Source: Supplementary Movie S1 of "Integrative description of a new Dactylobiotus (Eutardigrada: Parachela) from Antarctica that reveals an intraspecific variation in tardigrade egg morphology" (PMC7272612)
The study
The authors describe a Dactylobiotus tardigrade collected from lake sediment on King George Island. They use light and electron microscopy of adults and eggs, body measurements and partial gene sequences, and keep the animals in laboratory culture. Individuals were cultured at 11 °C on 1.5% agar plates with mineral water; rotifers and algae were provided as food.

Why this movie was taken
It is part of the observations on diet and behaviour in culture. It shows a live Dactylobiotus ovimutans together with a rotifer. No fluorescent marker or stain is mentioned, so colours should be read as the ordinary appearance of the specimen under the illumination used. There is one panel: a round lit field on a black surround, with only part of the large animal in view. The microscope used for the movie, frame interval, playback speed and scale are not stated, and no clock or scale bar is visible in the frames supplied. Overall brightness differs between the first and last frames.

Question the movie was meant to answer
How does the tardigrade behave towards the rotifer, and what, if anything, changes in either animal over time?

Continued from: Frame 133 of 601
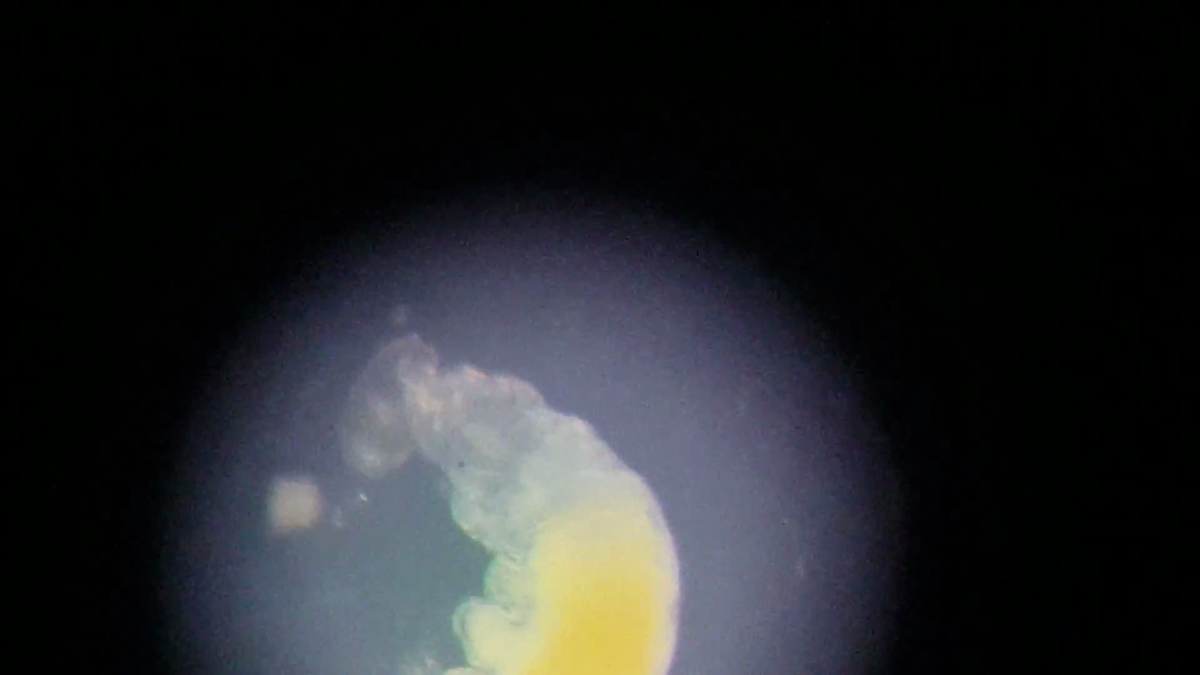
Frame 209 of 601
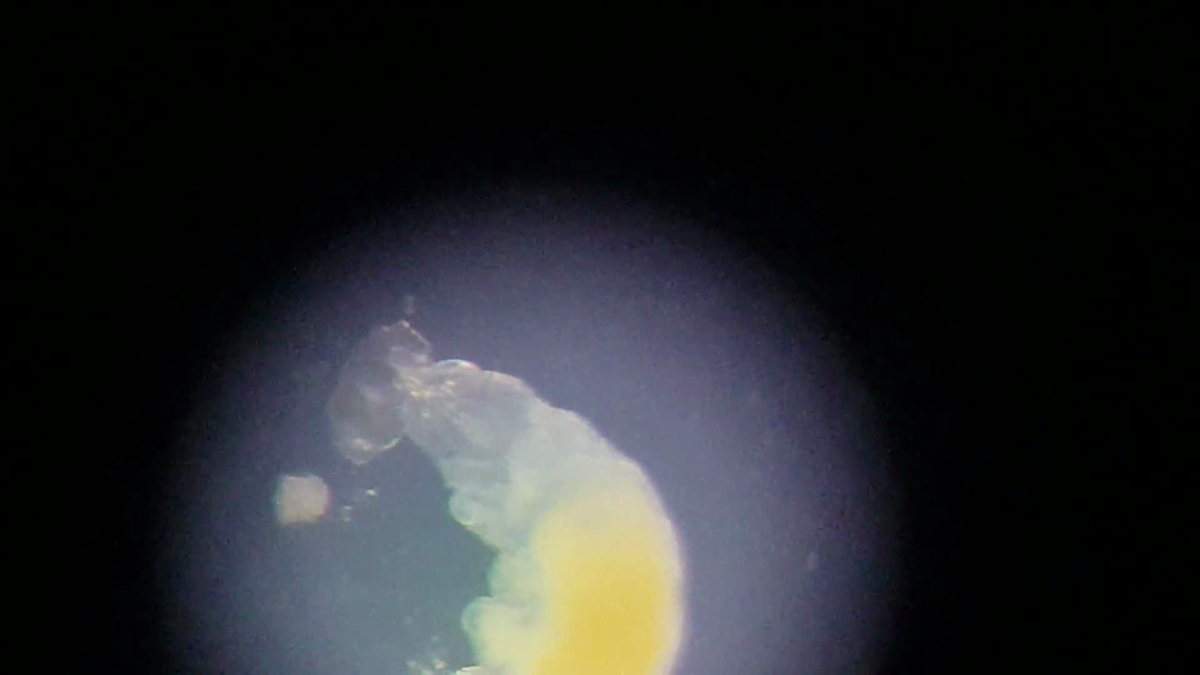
The tardigrade moves the whole front of its body forward and slightly ventrally, passing over its planted first leg. Head and rotifer travel farthest, the front trunk about three quarters as far and the first-leg bulge about half, while the middle trunk and posterior leg hardly shift against the nearby particle. When focus returns early in the interval, the bright claw tip is still in its old place. It then shortens and merges into the advancing ventral margin, so the body has covered the foot or the leg has been drawn in. This gradient suggests an advance from an anchored rear, probably by straightening of the ventral curve with some pull from the front leg.

The same focus shift sharpens the refractile streaks and loses the dark speck, which therefore lies at a different depth. The streaks converge on the contact zone, as stylets and buccal tube would, but internal muscle or cuticle folds are possible. They show no repeated stroke.

The rotifer is carried without slipping. It shows a thin, angular edge at its dorsalmost end and a pale interior. This could mean a slack, partly emptied body wall, but its length is nearly unchanged and the sharper focus would also reveal existing folds. It makes no clear escape movement. Sustained holding is well supported; removal of its contents is still not shown.

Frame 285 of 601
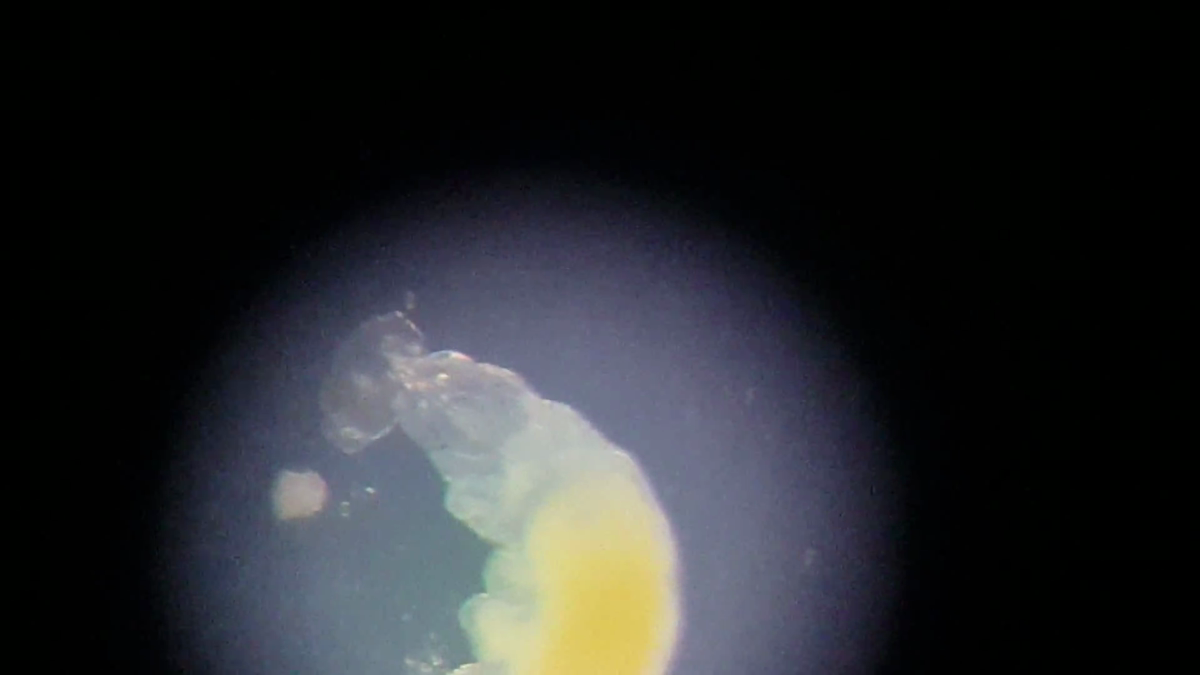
The tardigrade keeps its mouth on the rotifer, and the head eases a little farther forward and dorsally, mostly in the second half of the interval. Part of the apparent movement is shared by the large particle, but the head moves clearly beyond it, with the front trunk following about half as far. The rotifer goes with the head: its dorsal end moves about as far as the snout and its ventral end slightly farther. It is therefore carried as one piece with a small tilt, as a slight roll or push of the head would cause. It does not bend or stretch on its own.

The refractile streaks behind the snout break into separate bright spots, with one stronger spot farther back near the end. Slight turning of the buccal apparatus or a focus change could explain this. The change gives no regular stroke, so pharyngeal pumping is still not shown.

The rotifer stays about the same length, with its folded wall and pale interior. If the tardigrade is drawing out fluid, the loss is too slow to measure here. The earlier suggestion of slackness gains no support.

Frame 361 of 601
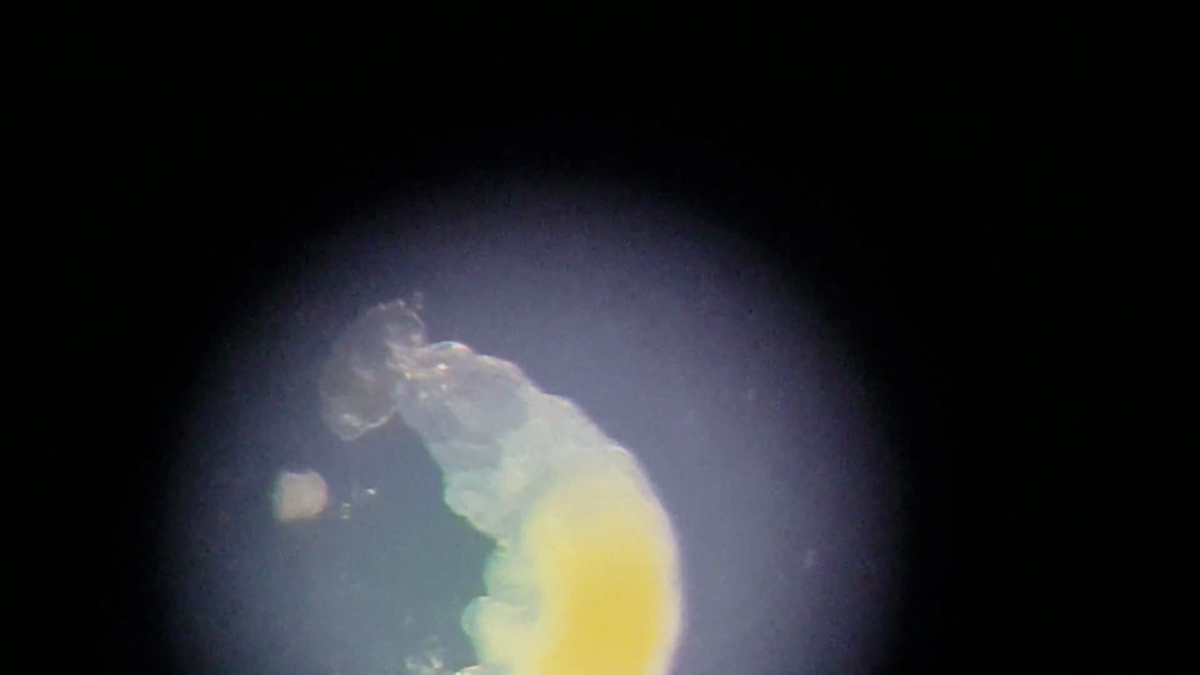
The tardigrade pulls its head back and up toward its dorsal side early in the interval, then slowly slides it forward again while keeping it raised. The pull and most of the lift come in the first third. Over the rest, the head regains the ground lost backward and still rises slightly. The front trunk and first-leg bulge also rise, gradually and by more than half as much, whereas the nearby particle and the posterior leg barely move. The whole front half is therefore straightening on an anchored rear, probably through dorsal muscle shortening against the cavity fluid.

The rotifer is carried as one piece, both ends rising by similar amounts, with less tilt than before. It therefore survives a backward tug as well as a push, still offers no visible resistance, and its unchanged length gives no measurable sign of emptying.

The refractile spots behind the snout keep regrouping, from a cluster to a row to scattered points, even while the outer head is nearly still. This hints at movement of the stylets or pharynx inside the head rather than of the head as a whole, but flicker and small rolls remain possible. No regular stroke emerges, and no material is seen passing inward, so the hold is firm but feeding remains an inference.

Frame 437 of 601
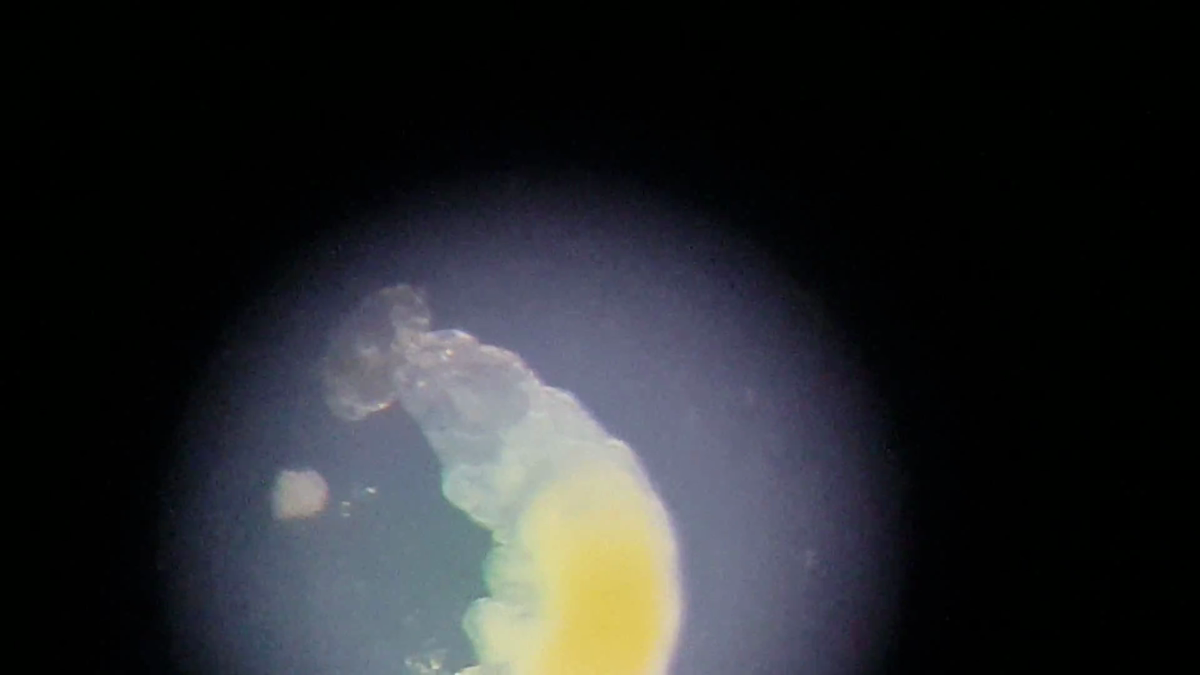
The tardigrade keeps its mouth on the rotifer and slowly lifts its head further toward its dorsal side. The lift comes in small steps, the clearest near the end, while the nearby particle and posterior leg hardly move. This weakens the sense of a settled hold in the last note: the front of the body is still ratcheting upward, probably by further dorsal muscle shortening, and the front trunk follows about half as far.

The rotifer follows, its ventral end rising slightly more than its dorsal end. Its length therefore looks marginally shorter, but a small tilt or fold could explain that, so it does not demonstrate emptying. As it rises, its dorsal end comes up against a loose speck that lies just beyond it and then overlaps it. Small projections seen there are at least partly this speck, so their disappearance does not show the rotifer withdrawing a part. It makes no clear escape effort.

Inside the head, the refractile structures again alternate between points and streaks. This remains compatible with working stylets or pharynx, but no regular stroke or inward flow is visible.

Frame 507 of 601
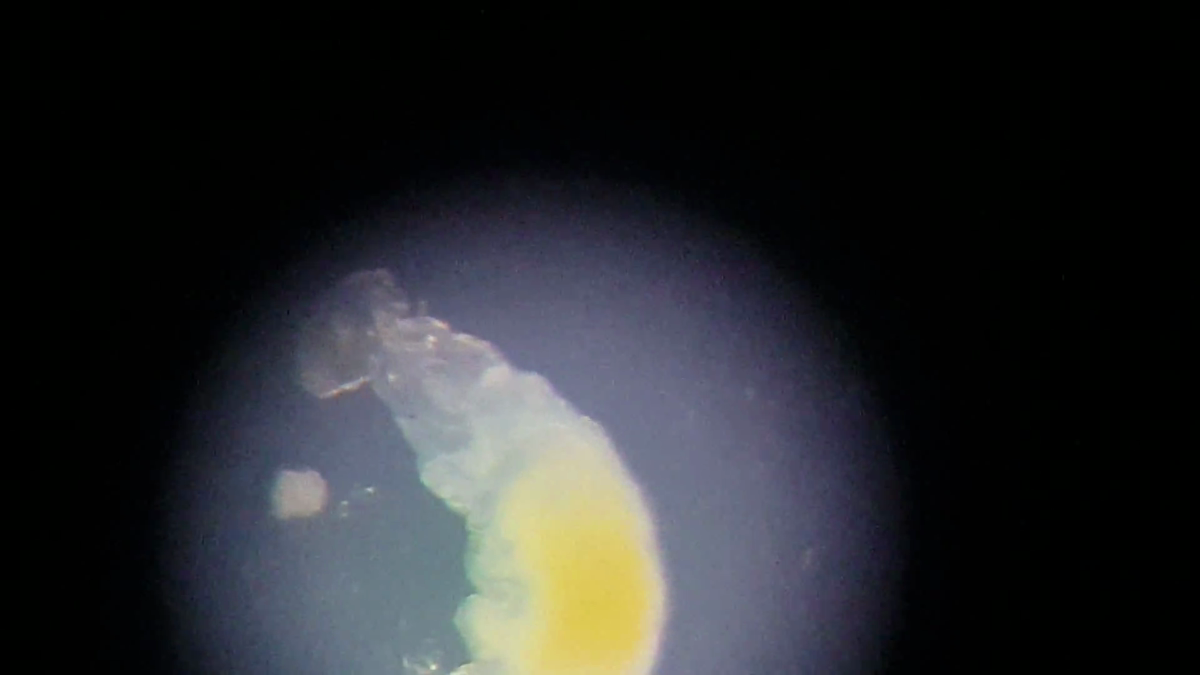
The tardigrade first finishes lifting its head dorsally, then brings its trunk into the movement, still holding the rotifer. During the lift the trunk stays still. Afterwards head, rotifer, front leg and gut mass all shift toward the ventral side, the posterior leg moving less, while the nearby particle stays put. The trunk is therefore no longer a fixed base. Trunk muscles, or legs out of view, are probably shifting or rolling it. The gut mass travels with the body, so its displacement does not show food passage.

A roll would also explain why a clear, rounded region behind the snout, possibly the pharynx, disappears under paler tissue as a dark speck reappears near the ventral side.

The rotifer follows without evident resistance. Its ventral end becomes straighter and sharper-edged, and its interior looks paler, consistent with a slack, partly emptied wall. However, its length barely changes, and turning or refocusing could produce the same look. Suction remains plausible but unproven.

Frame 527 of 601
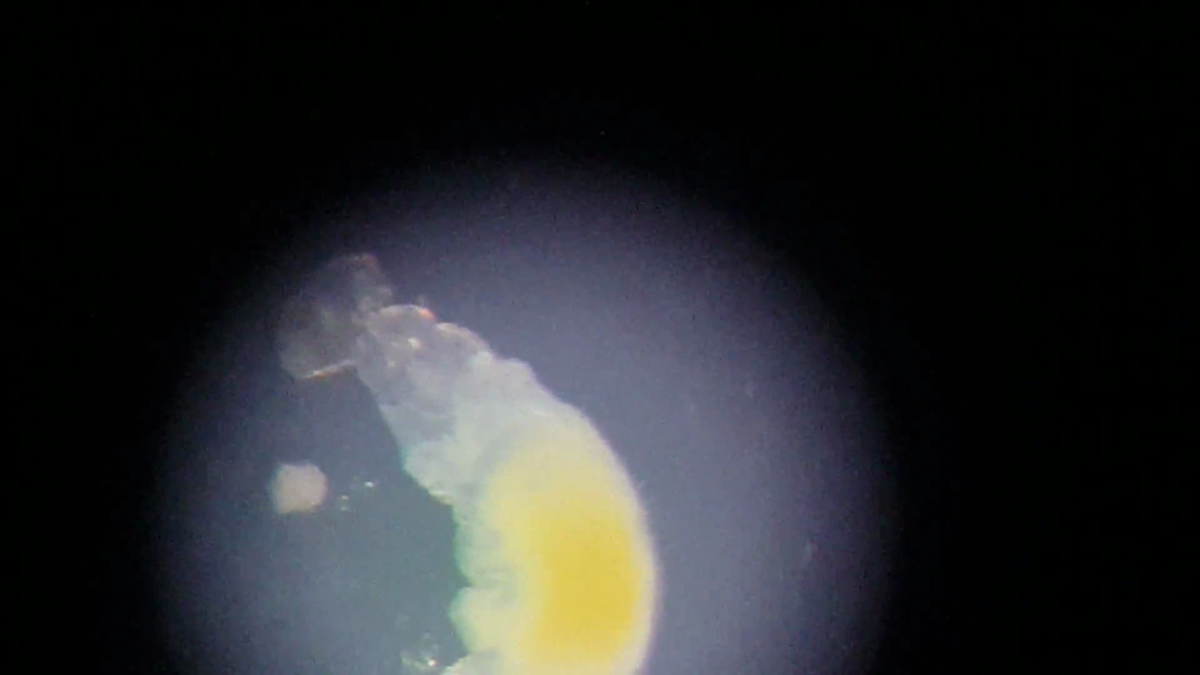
The tardigrade keeps its mouth on the rotifer and moves its whole front end forward, continuing the trunk movement of the last note. Head and rotifer advance gradually along the head's own axis, well beyond the slight drift of the nearby particle, and the front trunk and first-leg bulge go as far as the head does. The gut mass shifts less, mostly toward the ventral side, and the middle trunk and posterior leg move only about a third as far. The front segments therefore travel as a block, and the stretching or straightening happens farther back, ahead of an anchored rear. Trunk muscles redirecting cavity fluid could do this; pulling by front legs hidden beneath the body is also possible, though no separate step is seen.

Behind the snout, one refractile spot brightens and then fades while its neighbours roughly keep their places. A slight roll could produce this glint, so it does not demonstrate a stylet or pharynx stroke.

The rotifer travels as one piece and keeps its length, width and straight ventral edge. The pale, folded look therefore persists without progressing: attachment withstands the push, but there is still no measurable emptying.

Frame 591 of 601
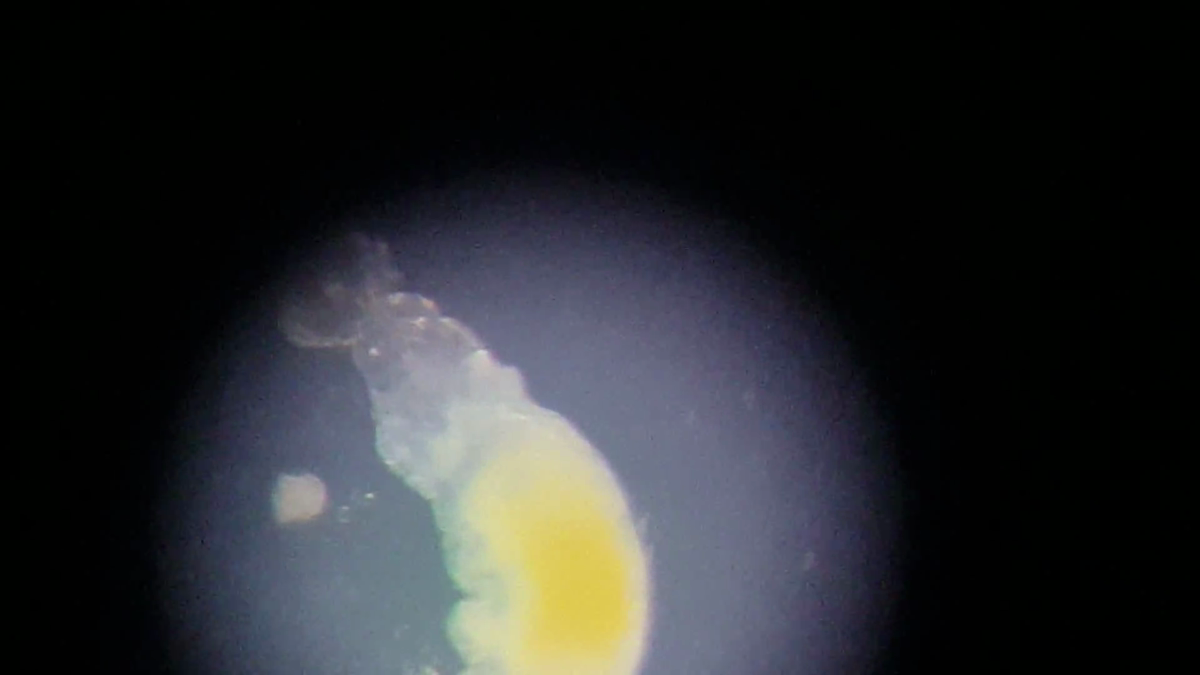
The tardigrade takes a step with a first leg as its front end surges forward, still holding the rotifer on its mouth. A pale patch over the first-leg bulge sweeps forward across the body, then emerges from the ventral margin as a bright, pronged tip, clearest around frames 557-559. This is almost certainly a claw-bearing foot. It then drops back against the body and fades, leaving the leg bulge well ahead of its old place. Most of the head's surge falls in the same few frames, while the front trunk moves less and the posterior leg hardly at all. Stepping by a front leg therefore accompanies extension from an anchored rear. The foot does not touch the rotifer, so it serves movement or support, not handling of the catch. Afterwards the posture is mostly held.

A clearer zone reappears behind the refractile spots, as a slight roll or stretching of the neck would allow. The pharynx may lie there, but no pumping is seen.

The rotifer turns with the head, its ventral end swinging forward more than its dorsal end. Its lower edge flattens and later curves slightly, and its dorsal lobe looks narrower and more ragged. This could be a slack body being tilted and folded, perhaps partly emptied, but most of the change follows the head's rotation, the rotifer has entered dimmer light, and no contents are seen passing inward. Feeding remains the likely explanation.

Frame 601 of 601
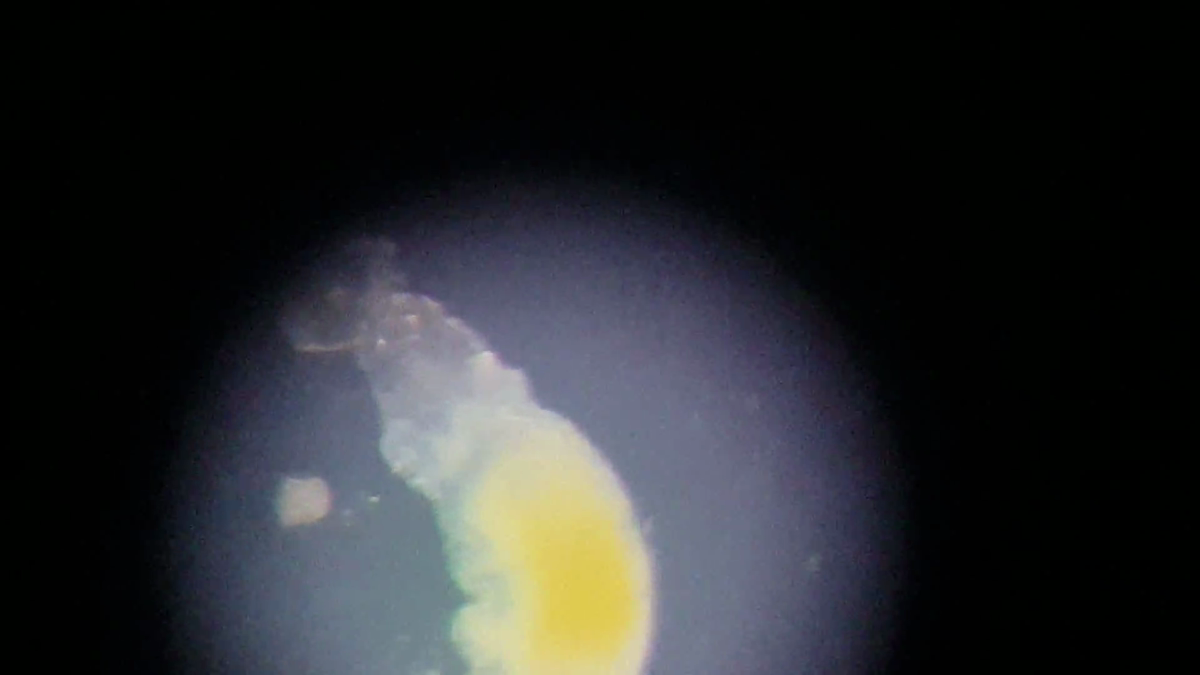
The tardigrade ends the movie still holding the rotifer in its extended posture, with only small movement inside the head. Early in the interval, a refractile spot near the ventral margin creeps forward toward the rotifer and then holds, while the head's outer contour barely moves relative to the nearby particle. The buccal apparatus may have shifted slightly, but a small roll is equally possible, and a single displacement is not pumping. The final sideways shift is shared by particle and tardigrade, so it is field drift.

The rotifer's ventral edge flattens again from the curve noted before, without clear shortening. That curve was therefore probably reversible folding or tilting, not progressive collapse; its fainter dorsal lobe comes with softer focus.

Over the whole movie, the tardigrade keeps a mouth-end hold through bending and extension, and the rotifer never clearly resists. This behaviour fits predation, but puncture, suction and the rotifer's death are not directly shown.

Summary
The tardigrade works as a soft hydrostatic body with clawed legs: muscle strands pull against a fluid-filled cavity, bending and extending the front while the rear stays anchored, and the first legs step. In tardigrades generally, stylets pierce food and a muscular pharynx sucks out the contents. Real time is unknown, so times are frame numbers. The snout is already on the rotifer's flank at frame 1. A slow dorsal lift of the head begins by about frame 41 and quickens by frame 49, carrying the rotifer. A first leg reaches forward by frame 51; its claw tip then stays fixed on the substrate until about frame 171 while the head eases back ventrally and the front body moves forward over it. A backward tug and lift (frames 285–309) and further dorsal lifts (to about frame 463) follow. From about frame 483 the trunk swings ventrally and forward, and a clear step by a first leg (frames 551–565) accompanies the last surge. From start to end, the distance from the posterior leg to the head grows by about 40%. The grip never visibly fails. The rotifer becomes more angular and loses its rounded ventral lobe around frames 447–463, but its length stays within about a tenth. Refractile structures behind the snout, probably the buccal apparatus, shift repeatedly without a resolved pumping rhythm.

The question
The movie answers partly. It clearly shows the tardigrade holding the rotifer by its mouth end throughout: the rotifer follows the head through dorsal and ventral bending, a backward tug, and the final advance. This is more than brief probing and fits predatory feeding; the authors' caption calls it feeding. The tardigrade changes posture and steps; the rotifer is passively carried and turns with the head by about 20 degrees. Whether it empties is unresolved, because its size barely changes, and rotation, focus and dim light alter its appearance. Capture, puncture, inward flow and release are not shown, so feeding is likely but not demonstrated by these frames, as is the rotifer's death.

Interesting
First, the rotifer never clearly resists or shows a beating crown. It may be defensively contracted, injured or already dead, which would make this scavenging. Its passivity is fairly certain; the cause is not. Filming from first contact, with live and freshly killed rotifers offered, would separate these.

Second, the grip survives bending both ways, tugging and stepping, and the visible claws never touch the rotifer: the legs appear to move or brace the body while the mouth alone holds the catch. Mouth suction, embedded stylets or sticky tissue could provide the hold. Firm attachment is well supported, its mechanism is a guess. High-speed, high-magnification imaging of the buccal tube, pharynx and feet could identify it and reveal any pumping.

Third, the tardigrade holds animal food while its trunk contains a large yellow mass. If this is algae, one individual may feed on both; it could instead be ovary or storage material. The mass is clear, its identity uncertain. Chlorophyll autofluorescence, gut-content DNA and labelled rotifers could test this.

